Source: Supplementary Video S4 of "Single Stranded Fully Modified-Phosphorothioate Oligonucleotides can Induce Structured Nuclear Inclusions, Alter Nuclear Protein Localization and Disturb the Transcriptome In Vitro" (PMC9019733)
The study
The authors deliver synthetic antisense oligonucleotides of different backbone and sugar chemistries, single stranded or annealed as duplexes, into cultured human cells, and test what they do to nuclear proteins, subnuclear bodies, cell survival and gene expression.

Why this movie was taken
It is one of a set of four live-cell movies of the same cell line under different treatments. Here the cells received Lipofectamine transfection reagent alone, with no oligonucleotide (label in frame: "Transfection reagent control"). The cells are human U2OS cells, genome engineered so that the endogenous SFPQ gene is tagged with GFP; green shows SFPQ, a nuclear DBHS-family protein associated with paraspeckles. Single panel, green fluorescence on a dark background. Imaging on an Incucyte S3 began immediately after treatment, at 1 h intervals; the printed clock runs from 1 hr to 48 hr over 48 frames. Scale bar 10 µm.

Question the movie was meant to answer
In cells given only the transfection reagent, what do the distribution of SFPQ and the number of cells in the field look like over 48 h, and does either change?

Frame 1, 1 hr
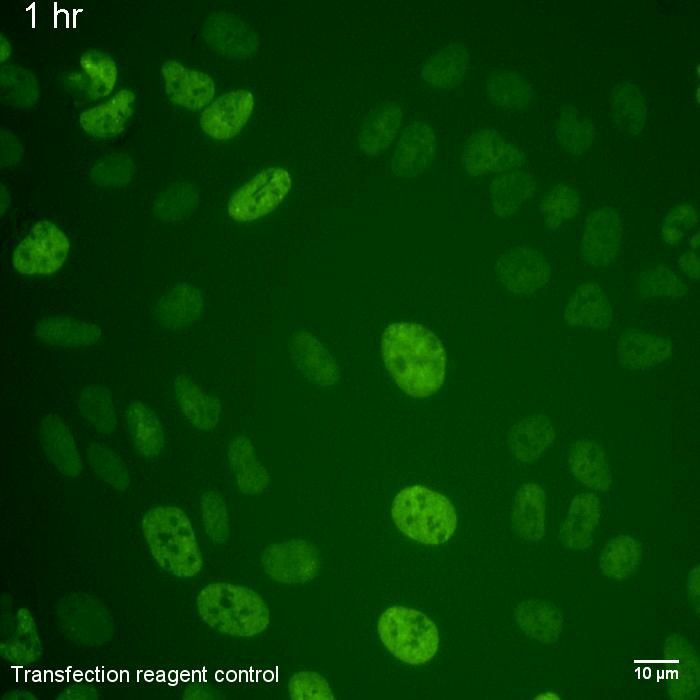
These U2OS cells carry GFP on their own SFPQ gene, so the signal follows the protein at its native expression level. SFPQ is an RNA- and DNA-binding DBHS protein that dimerises with partners such as NONO. It works in transcription, splicing and DNA repair throughout the nucleoplasm, and a fraction assembles on the lncRNA NEAT1 to form paraspeckles. Other work shows that phosphorothioate oligonucleotides can bind DBHS proteins and pull them into abnormal nuclear bodies. This control asks whether the lipid carrier alone redistributes SFPQ or costs cells their growth or survival.

At 1 hr the cells look like a spread, interphase population: SFPQ fills some 50 to 60 mostly smooth, oval nuclei, with little evident in the cytoplasm. The rounded dark holes in the brighter nuclei are most likely nucleoli, which SFPQ largely avoids. Fine grains stand out slightly from the nucleoplasm and could include paraspeckles, but without a NEAT1 marker they cannot be identified; no large aggregates are present. About a dozen nuclei are much brighter than their neighbours, perhaps because they carry more tagged alleles or express more SFPQ. A few nuclei are lobed or fragmented, so the starting population is not perfectly uniform. Open space remains for the cells to divide into.

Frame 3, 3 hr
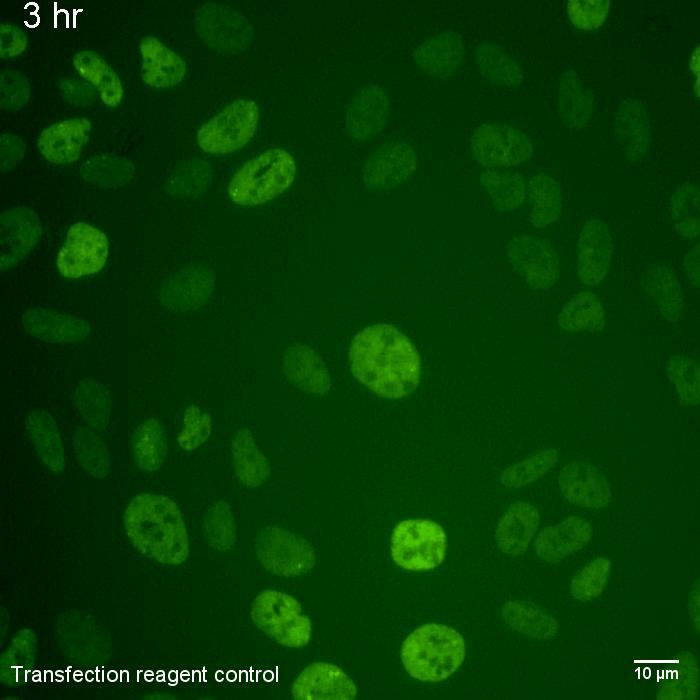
The cells are crawling and reshaping, and SFPQ stays where it was: spread through the nucleoplasm, absent from the presumed nucleoli, with no large aggregates. Nuclei shift by up to about one nuclear width between hourly frames, as expected of motile U2OS cells still adhering and pulling on the substrate.

Some nuclei deform as they move. One dim nucleus left of centre is drawn to a point at 2 hr, then is small and lobed at 3 hr. A bright one in the lower centre contracts from a broad oval to a compact, brighter form. Both probably reflect changing cytoskeletal tension or cell spreading, which concentrates the same SFPQ into a smaller area; early stress or approaching mitosis is also possible.

A few small foci look slightly sharper, possibly paraspeckles or a focus difference. I see no clear division or death, and cell number is roughly unchanged. The apparent fragment at upper left in the first note now resolves as a separate, dim nucleus.

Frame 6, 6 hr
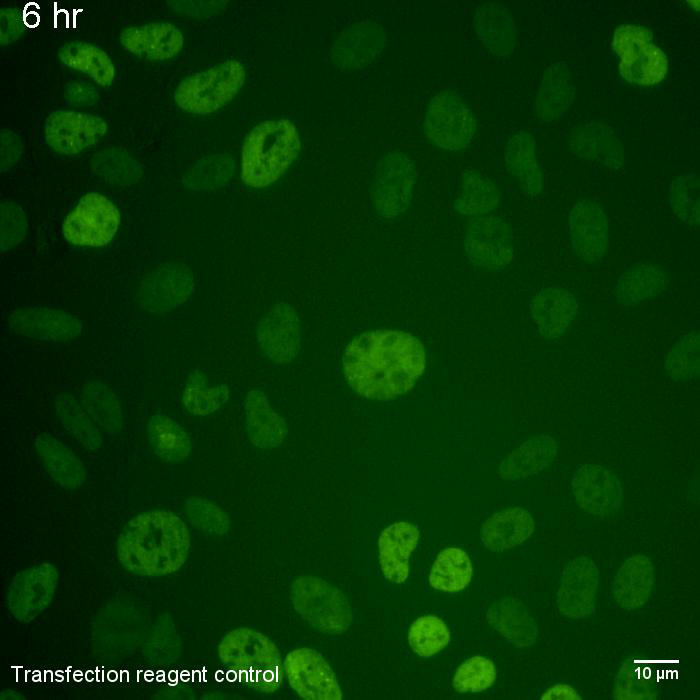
Two bright lower-centre cells divide, so transfection reagent alone is not blocking mitosis. The compact nucleus from the last note has become a pair by 4 hr. I favoured cytoskeletal tension to explain its contraction, but it was most likely a cell nearing mitosis.

The second cell, below it, shows how SFPQ behaves during division. At 5 hr its nuclear boundary is gone and SFPQ fills the whole cell body, as expected once the nuclear envelope breaks down and nucleoplasmic protein mixes with cytoplasm. By 6 hr two small, bright nuclei have re-formed and the cytoplasm is dark again, probably because nuclear import through the rebuilt envelopes has recovered the protein. Release and recovery therefore take under about two hours.

Both daughter pairs keep their mother's high signal, so brightness seems heritable over one division, consistent with a difference in tagged alleles or expression. Non-dividing cells keep diffuse SFPQ with occasional small foci and no large aggregates, and I see no clear death.

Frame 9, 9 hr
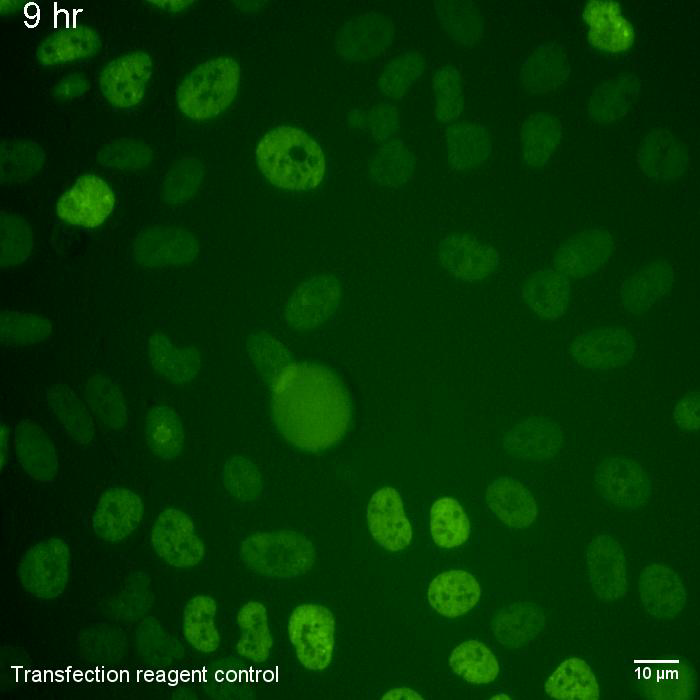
Mitosis continues in cells exposed to the lipid carrier: at least three more nuclei give way to daughter pairs, including two bright cells at lower left. In both, SFPQ spreads out of the nucleus at 7 hr and is back inside paired daughter nuclei by 8 hr. A dim cell at upper centre does the same between 8 and 9 hr. A small extra body beside one of its daughters may be a micronucleus from a missegregated chromosome.

The very large central nucleus enlarges at 7 hr, then the cell rounds up with SFPQ filling it evenly at 8 and 9 hr, consistent with envelope breakdown. Its size suggests extra DNA content, and this mitosis is running longer than the others, perhaps because more chromosomes must align. Its smooth outline without blebs argues against death, but the outcome is open.

Interphase cells keep diffuse SFPQ. One nucleus at left retains a bright central cluster, already present at 6 hr and not shared by its neighbours.

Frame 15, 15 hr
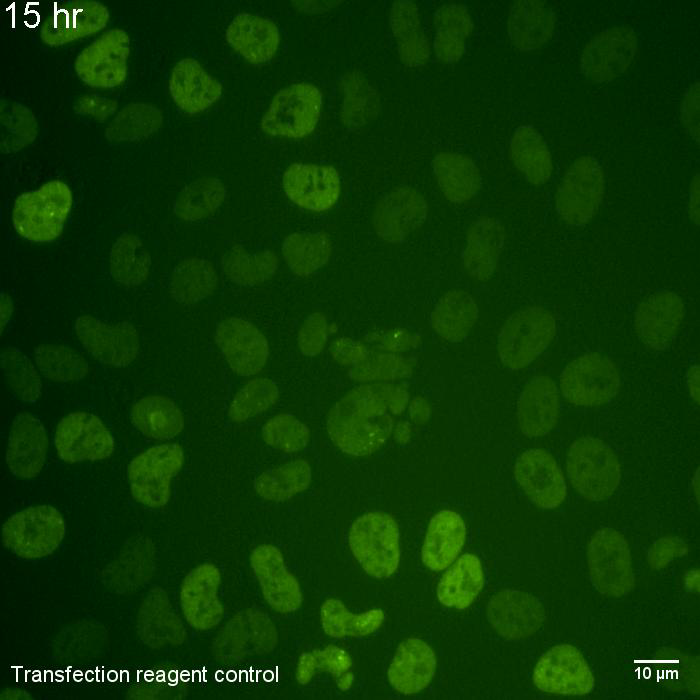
The giant cell leaves mitosis between 9 and 10 hr, but its chromosomes segregate badly: SFPQ returns to two clusters of lobed nuclei and micronuclei rather than two clean daughters. A multipolar spindle handling extra chromosomes is the likely cause, and whether the cytoplasm divided cannot be seen. The fragments persist to 15 hr and the largest nucleus expands, which favours aberrant mitotic exit over apoptosis. Their SFPQ dims relative to the neighbouring bright nuclei, probably by dilution as they swell.

Elsewhere proliferation continues, with at least five further cells producing daughter pairs. The bright upper-centre cell releases SFPQ at 10 hr and has two nuclei by 11 hr. A bright lower cell does the same around 12 hr, but its daughters stay lobed with bright spots, so they too may have missegregated. Without an untreated control, I can't attribute these errors to the lipid.

Interphase SFPQ remains mostly diffuse with small foci, and the bright central cluster at left persists in just that nucleus.

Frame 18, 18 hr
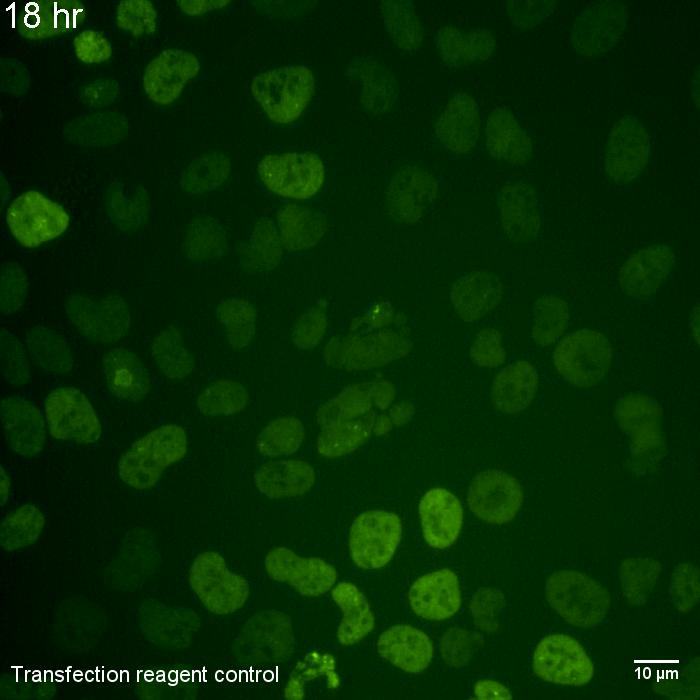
The population keeps dividing: at least five more cells complete mitosis in three hours. The bright cell at the left edge is caught dividing at 17 hr and has two nuclei by 18 hr. A dim cell beside the bright lower pair spreads its SFPQ at 16 hr and has paired nuclei at 17 hr. Others, including a bright upper-left cell, go from one nucleus to two within an hour, so release and re-import can be faster than my two-hour bound. A blurred, two-lobed cell at right is probably mid-division.

The two lobed sisters from the 12 hr division diverge. One keeps a curved, continuous nucleus, while the other breaks into beads with bright SFPQ granules. That suggests worsening nuclear damage, perhaps early death, though it has not detached. The giant cell's fragments persist and only change shape.

Other interphase cells show no new SFPQ redistribution. The slight overall dimming accompanies a darker background, so it need not mean SFPQ loss.

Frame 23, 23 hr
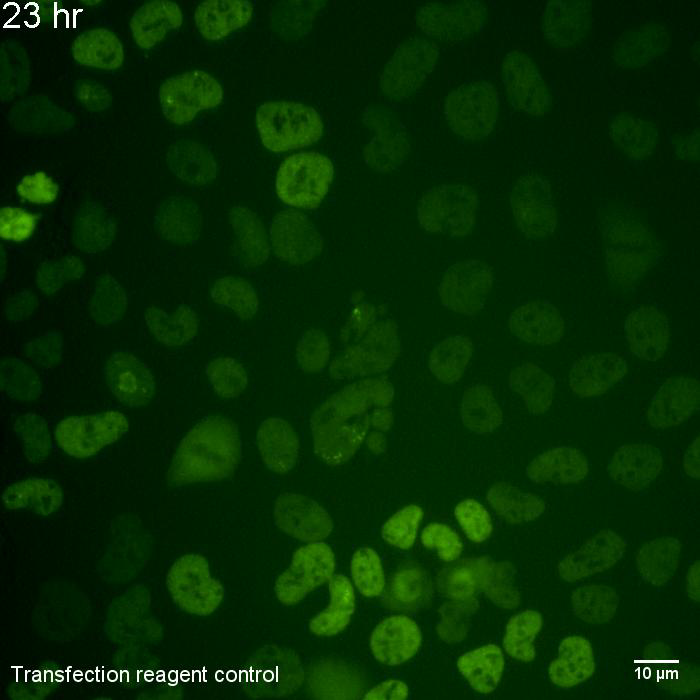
The cells have entered a burst of mitoses, at least eight in five hours, so the field is becoming more crowded with no sign that lipid carrier blocks proliferation. The blurred cell at right becomes two nuclei by 19 hr, supporting my reading of it as dividing. Three neighbouring bright lower cells divide in turn between 20 and 23 hr, and the left-edge bright cell follows.

Several dividing cells show a dark band across released SFPQ, including a left-centre cell at 23 hr. The band is probably the metaphase plate, with condensed chromosomes largely excluding SFPQ. In the newest lower pair, bright centres sit within a dimmer cytoplasmic haze, consistent with nuclear re-import in progress.

The beaded nucleus loses its outline at 21 hr, with bright patches in a haze, and a rounded body evenly filled with SFPQ lies in its place at the bottom edge at 22 and 23 hr. That matches envelope breakdown in the dividing cells here, so it may be entering mitosis despite its damaged nucleus; only about 9 h after its own birth, envelope rupture in a dying cell is also possible. The giant cell's fragments survive, with clearer foci along one margin, and the left nucleus keeps its central cluster. Other interphase nuclei keep diffuse SFPQ.

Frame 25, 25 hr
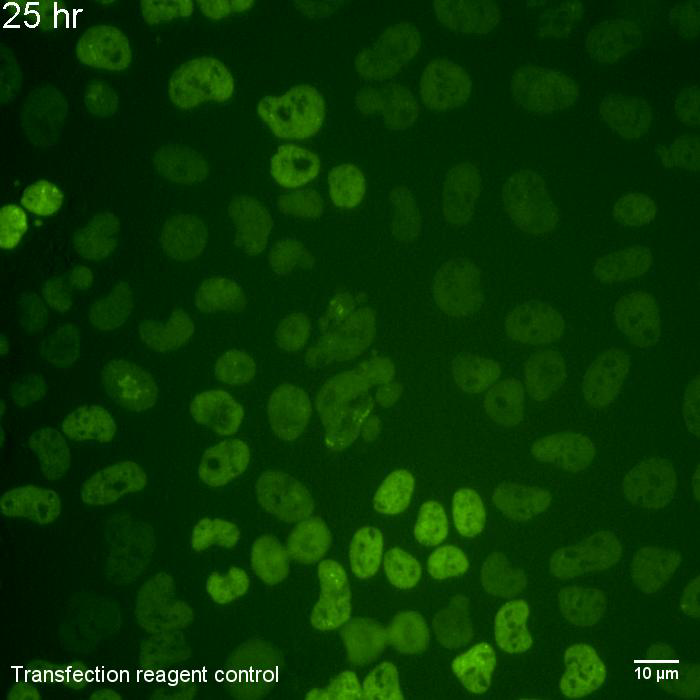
The wave of mitoses continues: at least eight cells divide or are dividing within two hours, so the lipid carrier is still not slowing proliferation visibly. The left-centre cell and the blurred cell at right, both banded at 23 hr, each have two SFPQ-filled nuclei by 24 hr, which supports reading the dark band as a metaphase plate. The lower pair with hazy cytoplasm now has sharp, bright nuclei on a dark background, as expected once import has recovered SFPQ.

At 25 hr one lower cell is caught late in division. SFPQ fills two rounded bodies joined at a narrow waist, probably a cleavage furrow before import is complete. A neighbouring pair is smooth and lacks clear nucleolar holes, whereas the left-centre daughters, about an hour older, show them, consistent with nucleoli re-forming after mitosis.

The left-edge daughters have become rounder, with small bodies nearby, possibly micronuclei. The giant cell's fragments and the left nucleus's cluster persist. Other interphase nuclei keep diffuse SFPQ, and I see no clear death.

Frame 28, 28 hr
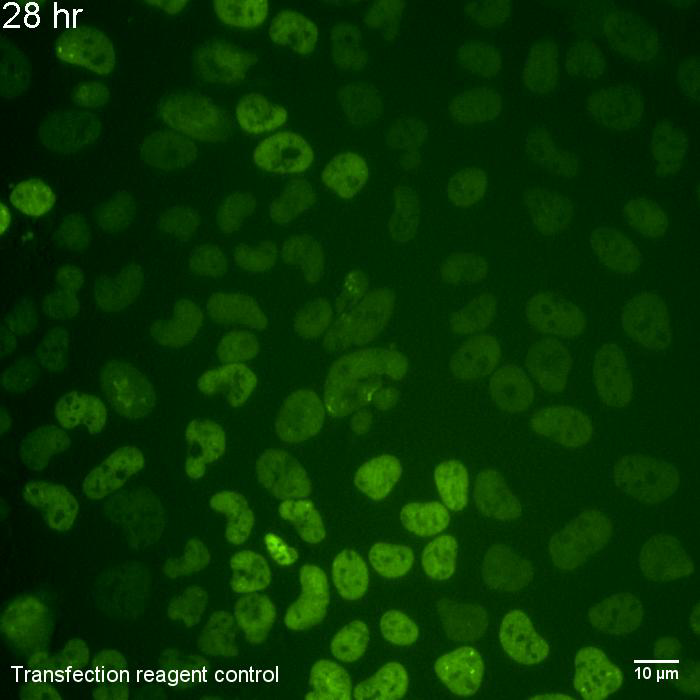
The cells keep cycling with lipid carrier alone, and around 110 nuclei now fill the field, about twice the starting 50 to 60, although migration across the edges also contributes. The furrowed lower cell becomes two SFPQ-filled nuclei by 26 hr, supporting cytokinesis. A bright upper-centre cell passes from one nucleus to two compact ones within that hour; these then enlarge, probably as import and chromatin decondensation proceed. Several dim cells right of centre also divide. At 28 hr two hazy bodies at upper left are probably daughters still recovering SFPQ.

The smooth lower pair opens nucleolar holes by 26 hr, as expected from newly divided cells, but one sister abruptly shrinks and brightens by 27 hr and stays compact. So soon after division, renewed mitosis is unlikely; early death or nuclear compression are better candidates.

A few interphase nuclei show sharper small foci, possibly paraspeckles, without wider SFPQ redistribution. The giant cell's lower nucleus smooths its outline and survives.

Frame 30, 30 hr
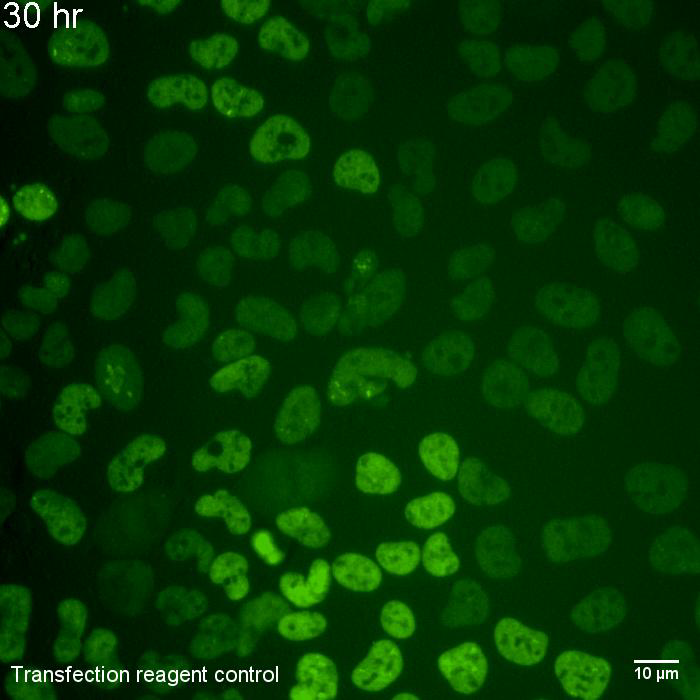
The cells keep dividing. The two hazy upper-left bodies become crisp nuclei by 29 hr, supporting daughters recovering SFPQ, and nucleolar holes are clear by 30 hr. At lower left, the rounded hazy cell gives way to a sharp nucleus at the edge. The dim nucleus above the compact sister loses its outline between 29 and 30 hr, leaving a broad, weak haze with a faint central band: probably mitotic entry, with envelope breakdown spreading SFPQ through the cell.

The compact sister goes from mottled at 28 hr to two-lobed, then small and uniformly bright. This continuing condensation makes early death likelier than simple compression, though it remains in place. Nearby, a bean-shaped nucleus folds into a V, perhaps squeezed by crowding.

The giant cell's two round micronuclei lose most of their signal by 30 hr, possibly through envelope rupture or by slipping beneath the main nucleus, which keeps its foci. Other interphase nuclei retain diffuse SFPQ.

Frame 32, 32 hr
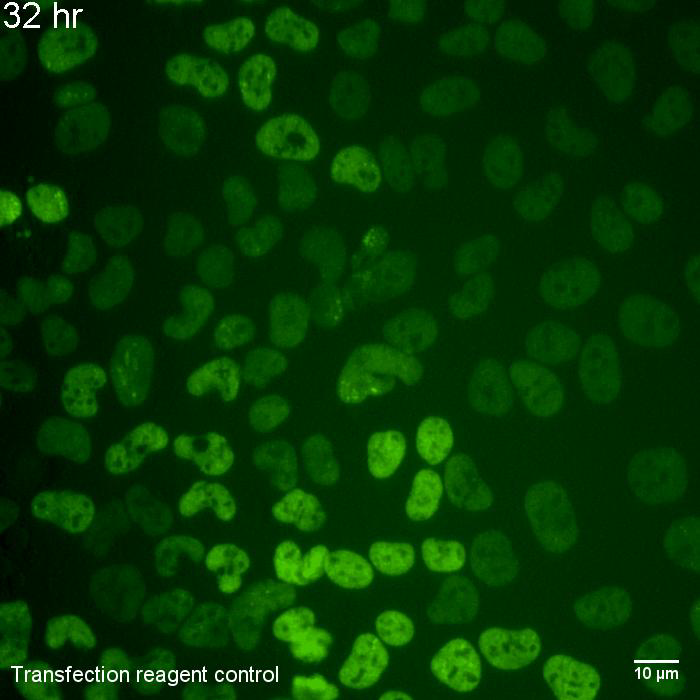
Cell division and loss of a single cell occur side by side here, but division clearly dominates under the lipid carrier. The two hazy lower-left cells each become two dim nuclei by 31 hr, confirming that SFPQ had been released by envelope breakdown and is now back inside the daughters. An oval nucleus left of the giant cell gives two smaller ones within the same hour. At the lower edge, a bright nucleus swells and loses its nucleolar holes at 31 hr; two irregular, uniformly bright bodies lie there at 32 hr, probably daughters early in nuclear re-formation.

The compact sister vanishes between 30 and 31 hr. After its progressive condensation, death and detachment are the likeliest explanation, though its end was not caught. Its neighbours remain intact.

The folded V nucleus now looks almost two-lobed. The left nucleus's cluster weakens, while foci appear along one nucleus near the giant cell; both could be paraspeckle changes or focus differences. SFPQ otherwise stays diffuse.

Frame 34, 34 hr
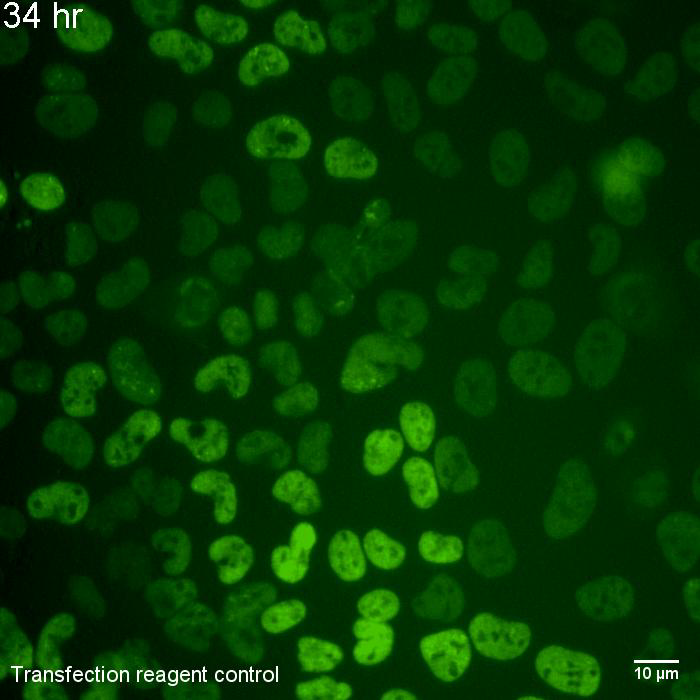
The population is still in an active run of mitoses, with at least three cells completing nuclear division. An upper-left dim nucleus becomes two small ones by 33 hr, and another left of the giant cell splits by 34 hr. Right of centre, a cell spreads its SFPQ into a faint haze at 33 hr and is replaced by two separated nuclei an hour later. New hazes at 34 hr, one at far right and one left of centre with a dark interior, are probably the next cells to enter mitosis.

The two irregular lower-edge bodies now have clear outlines and nucleolar holes, supporting their identity as new daughters. Just above them, an elongated nucleus folds sharply into a C and looks smoother. Pressure from its close neighbours probably bends it; loss of nucleoli before division is possible. One arm of the folded V nucleus also turns smooth and bright; condensation or overlap could explain it.

A bright, out-of-focus body appears over two upper-right nuclei, possibly a detached, rounded cell that drifted in, since both underlying nuclei survive. Other interphase nuclei keep diffuse SFPQ.

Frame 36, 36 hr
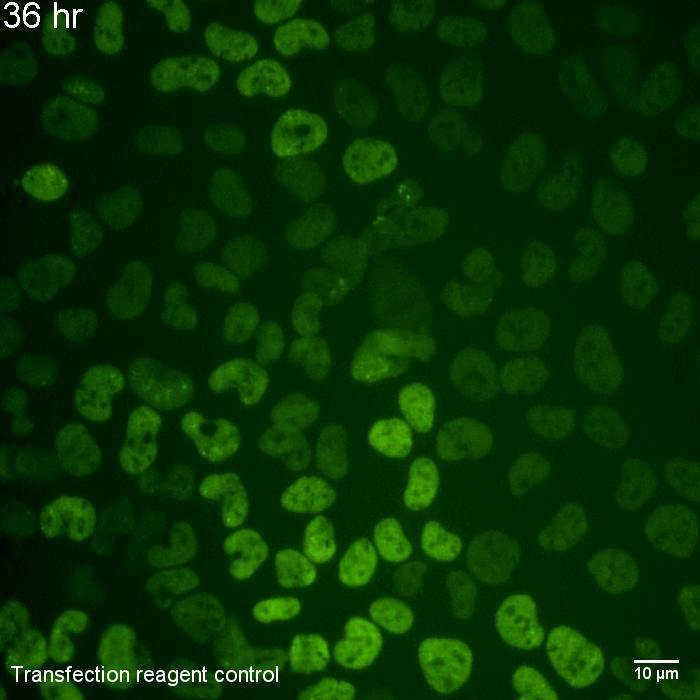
The population keeps proliferating under lipid carrier alone, with at least five cells completing mitosis in two hours. The dark-centred haze left of centre becomes two nuclei by 35 hr, and the far-right haze gives two by 36 hr, so both were indeed dividing. Two large nuclei right of centre go through the full cycle: SFPQ fills nuclei at 34 hr, spreads as a faint haze at 35 hr, and occupies separated daughters at 36 hr. A dim lower-centre nucleus also divides, its daughters still faint at 35 hr, probably with re-import incomplete.

The smooth, bright two-lobed body in the lower centre resolves into two nuclei with nucleolar holes by 35 hr, most likely post-mitotic sisters, though separation of overlapping cells is possible.

A dim neighbour lying between the giant cell's upper fragments and its folded lower nucleus becomes a broad haze at 36 hr, probably entering mitosis. The blurred upper-right body disappears while both nuclei beneath survive, supporting a drifting cell. The giant cell retains its foci; SFPQ elsewhere stays diffuse.

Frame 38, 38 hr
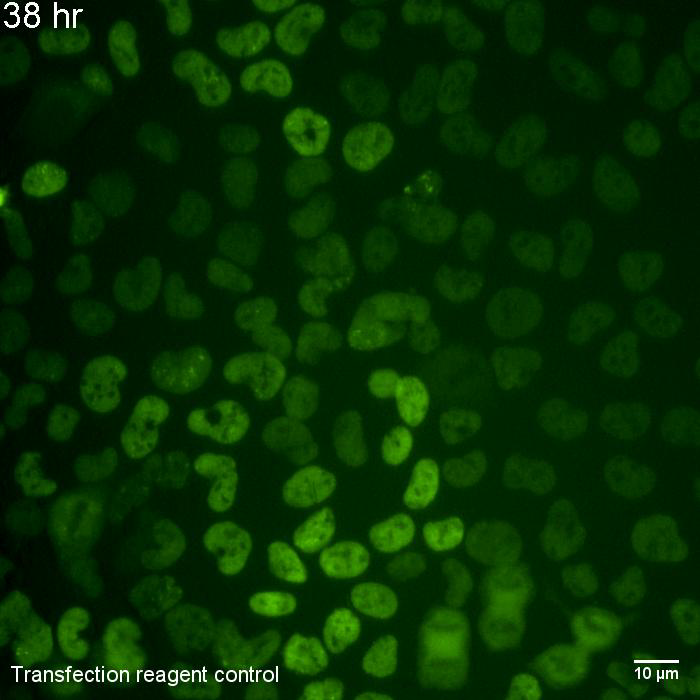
The bright cells at lower right go through mitosis nearly together. Three neighbours still hold SFPQ in nuclei with nucleolar holes at 37 hr, and by 38 hr all three have released it. In two, SFPQ fills elongated cell bodies crossed by paired dark bands, probably the two chromosome sets separating in anaphase. The third is further along, with two lobes joined at a waist, each with a dark bar. Envelope breakdown to chromosome separation thus takes under an hour. Their similar timing and brightness could reflect shared ancestry.

A bright central cell shows the earlier stage: a single band at 37 hr, probably the metaphase plate, then two compact daughters on either side of a neighbour at 38 hr. At least three dimmer cells also yield pairs, and a bright cell at lower left and a dim one at upper left now spread their SFPQ. The giant cell's foci persist, and other interphase nuclei keep diffuse SFPQ, so lipid carrier still shows no block to division.

